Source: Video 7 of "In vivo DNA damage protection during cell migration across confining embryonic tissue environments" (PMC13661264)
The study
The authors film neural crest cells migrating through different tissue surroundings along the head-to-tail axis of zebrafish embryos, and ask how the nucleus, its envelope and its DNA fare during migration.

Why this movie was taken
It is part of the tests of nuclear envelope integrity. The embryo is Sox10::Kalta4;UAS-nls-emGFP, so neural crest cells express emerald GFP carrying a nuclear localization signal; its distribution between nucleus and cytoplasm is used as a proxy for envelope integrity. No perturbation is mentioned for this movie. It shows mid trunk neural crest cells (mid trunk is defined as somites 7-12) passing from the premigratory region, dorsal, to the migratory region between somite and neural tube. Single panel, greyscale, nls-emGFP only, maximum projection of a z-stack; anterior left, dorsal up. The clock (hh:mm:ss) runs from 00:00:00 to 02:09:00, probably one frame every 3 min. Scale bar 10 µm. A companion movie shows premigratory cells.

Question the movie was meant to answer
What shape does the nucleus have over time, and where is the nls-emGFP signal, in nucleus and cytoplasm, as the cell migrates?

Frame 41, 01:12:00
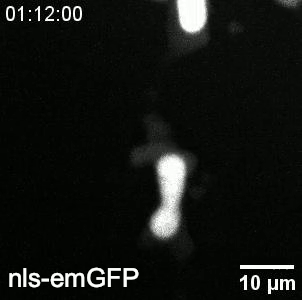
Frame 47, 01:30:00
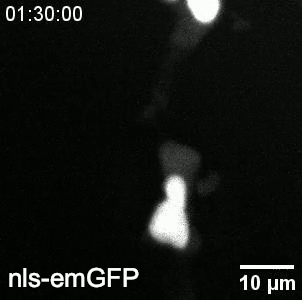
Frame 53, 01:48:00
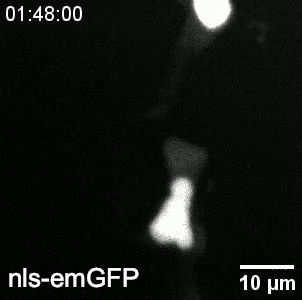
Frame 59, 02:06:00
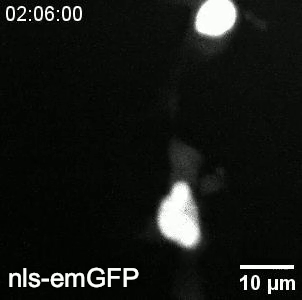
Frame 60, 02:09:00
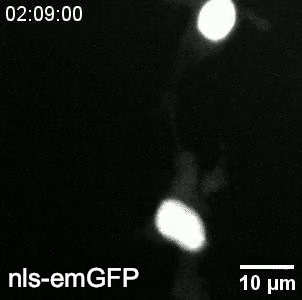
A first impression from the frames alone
Leader rear withdrawal coincides with the follower's process reaching it. Seen: about 01:21 the follower's faint process lies in line with, and nearly meets, a thin spike on the leader's tail. By 01:24 the tail and side pocket have collapsed into a cap, the rear of the nucleus has advanced, and a new ventral process is visible. At 02:09 the strand meets the cap in projection in the same interval as the cap narrows and the nucleus compacts. The compactions at 01:33 and 01:54 also occur with the follower's process far extended, but at 01:45-01:48 it is extended without compaction. Inference: follower contact may trigger rear release or forward drive in the leader, as in contact inhibition of locomotion. The reverse order, or chance, is equally possible with two events.

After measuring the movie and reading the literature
Follower's touch not shown to free leader's tail
In one zebrafish embryo movie, a faint arm from a trailing neural crest cell joins the tail of the cell ahead in five frames, but much of the tail withdrew while no firm link was visible, so the movie cannot show that touch makes the front cell let go.

Trunk neural crest cells leave the dorsal neural tube in chains, one leader with followers behind. The first reader saw the follower's thin process seem to reach the leader's tail as the tail withdrew, and suggested that touch may release the rear.

What is missing comes first. This movie shows leaked GFP in maximum projection, so a link cannot be told from overlap, and no opened movie offers a pair with separable contact and no-contact periods. Everything below is one pair.

The links are real in projection. In 5 of 29 frames (45, 72, 81, 102 and 129 min) a faint strand joins the cells, above every displaced null path. The reader named two of the five.

The timing is mixed. The leader's rear retreated 6.9 µm from 54 to 69 min with only a weak link, and moved just 0.4 µm net from 78 to 126 min although two links fall there. The side pocket said to collapse at 01:24 had been shrinking since 60 min, and the ventral process was already rising from about 72 min. Only 02:09 shows rear, nucleus and link changing in one interval, and the movie ends there.

Some numbers favour the reader. In the interval after a link, the rear advances in 3 of 4 cases (mean 1.44 against 0.58 µm, p 0.054) and the nucleus in 3 of 4 (p 0.036). Others do not: no relation for the rear in the same interval, a relation that weakens with looser cut-offs, and no significant correlation. None is corrected for several tests, and the cut-off was chosen afterwards.

In Video 3, one leader's tail collapses into a cap with the nearest separate membrane signal about 9-12 µm away beforehand, though segmentation there is unstable. So retraction can happen without a visible process. In Video 5 the membranes look continuous both while the leader advances 25 µm and while it stalls for about 28 min, so contact alone does not set its movement, and the case does not discriminate.

I infer that the leader retracts as part of its own stepwise advance and the follower fills the track (about 55%). A taut retraction fibre that appears just before recoil, or a true contact response, remains possible (about 20% each).

The source passages and supplement pages read do not report this; Fig. 4a could not be viewed. The nearest paper, PMC4893160, already reports protrusion collapse on contact and leaders that pause until contact returns. What this movie adds is inconclusive timing from one pair.

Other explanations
1) Follower contact triggers rear release or forward drive (contact inhibition of locomotion). About 20% as the cause here. For: the post-link steps above; published protrusion collapse on contact and leader pausing until contact is restored (PMC4893160). Against: no relation in the same interval, weak and cut-off-dependent relation in the next; withdrawal without a firm link; no rear step after the 102-min link; the Video 3 leader. Published collapse is at the contact point, not a shown rear retraction.

2) The link is the leader's own retraction fibre or a stretched residual attachment, seen when the rear is taut and about to recoil, so order is reversed or mechanical. About 20%, and may coexist with the best explanation. For: at 02:09 the lower thread occupies ground the cap held one frame earlier (rear 139 to 152 px); at 01:21 the leader has a spike pointing at the strand; early on the leader was close to or joined with dorsal cells. This could also give the post-link steps. Against: most of the strand is continuous with the follower in adjacent frames. One faint channel cannot assign ownership.

3) Projection overlap at different depths: cannot be excluded; removes contact, not retraction.

4) Noise or splice: unlikely. Links are 2-3 times the highest null path; no repeated frames after frame 17.

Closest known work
PMC4893160 (opened), zebrafish trunk crest, is nearest. Same: leader-follower chains; sustained but very dynamic contacts; protrusions collapse on contact, suggesting contact inhibition; saltatory speed; after a follower is ablated the leader repolarises backward, pauses, and resumes once contact is restored. It cites Jesuthasan 1996 for protrusion collapse (not opened). Differs: no timing of follower touch against rear withdrawal or nuclear compaction in the passages read. Left as new: only this one pair's timing, which is inconclusive.

PMC9129880 (opened by passages): models the chain with contact inhibition and co-attraction; no rear-retraction timing in those passages.

PMC3367809 (opening only): short-lived filopodial contacts in crest chains. PMC5988567 and PMC4552721 (openings only): contact redistributes adhesive forces and repolarises neural crest cells.

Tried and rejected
First script failed. The downward tip search under-detected the process. A first path test called links at 45, 81 and 129 min; its cut-off depended on the frame's null paths. A 36-setting check called 45 min in 34, 81 in 28, 72 in 19, 48 in 10, 105 in 3 and 102 in 1, but wrongly excluded 129 and 126 min through an undefined null value. Both were replaced by the weakest-link score.

Gap against rear or nuclear step: nothing. Grouping 45, 81 and 129 min gave p 0.008 (rear) and 0.001 (nucleus), and 45 plus 81 gave 0.047 and 0.007; set aside because events were chosen after looking and intervals mixed.

My earlier reading of Video 5 as evidence against a trigger is withdrawn: the membranes look continuous during both advance and stall. My earlier statement that withdrawal wholly preceded contact is withdrawn because of the 72-min link. Video 3 front positions were unstable; a first combined script gave no output. No report of this timing was found in the literature searches, open papers only.

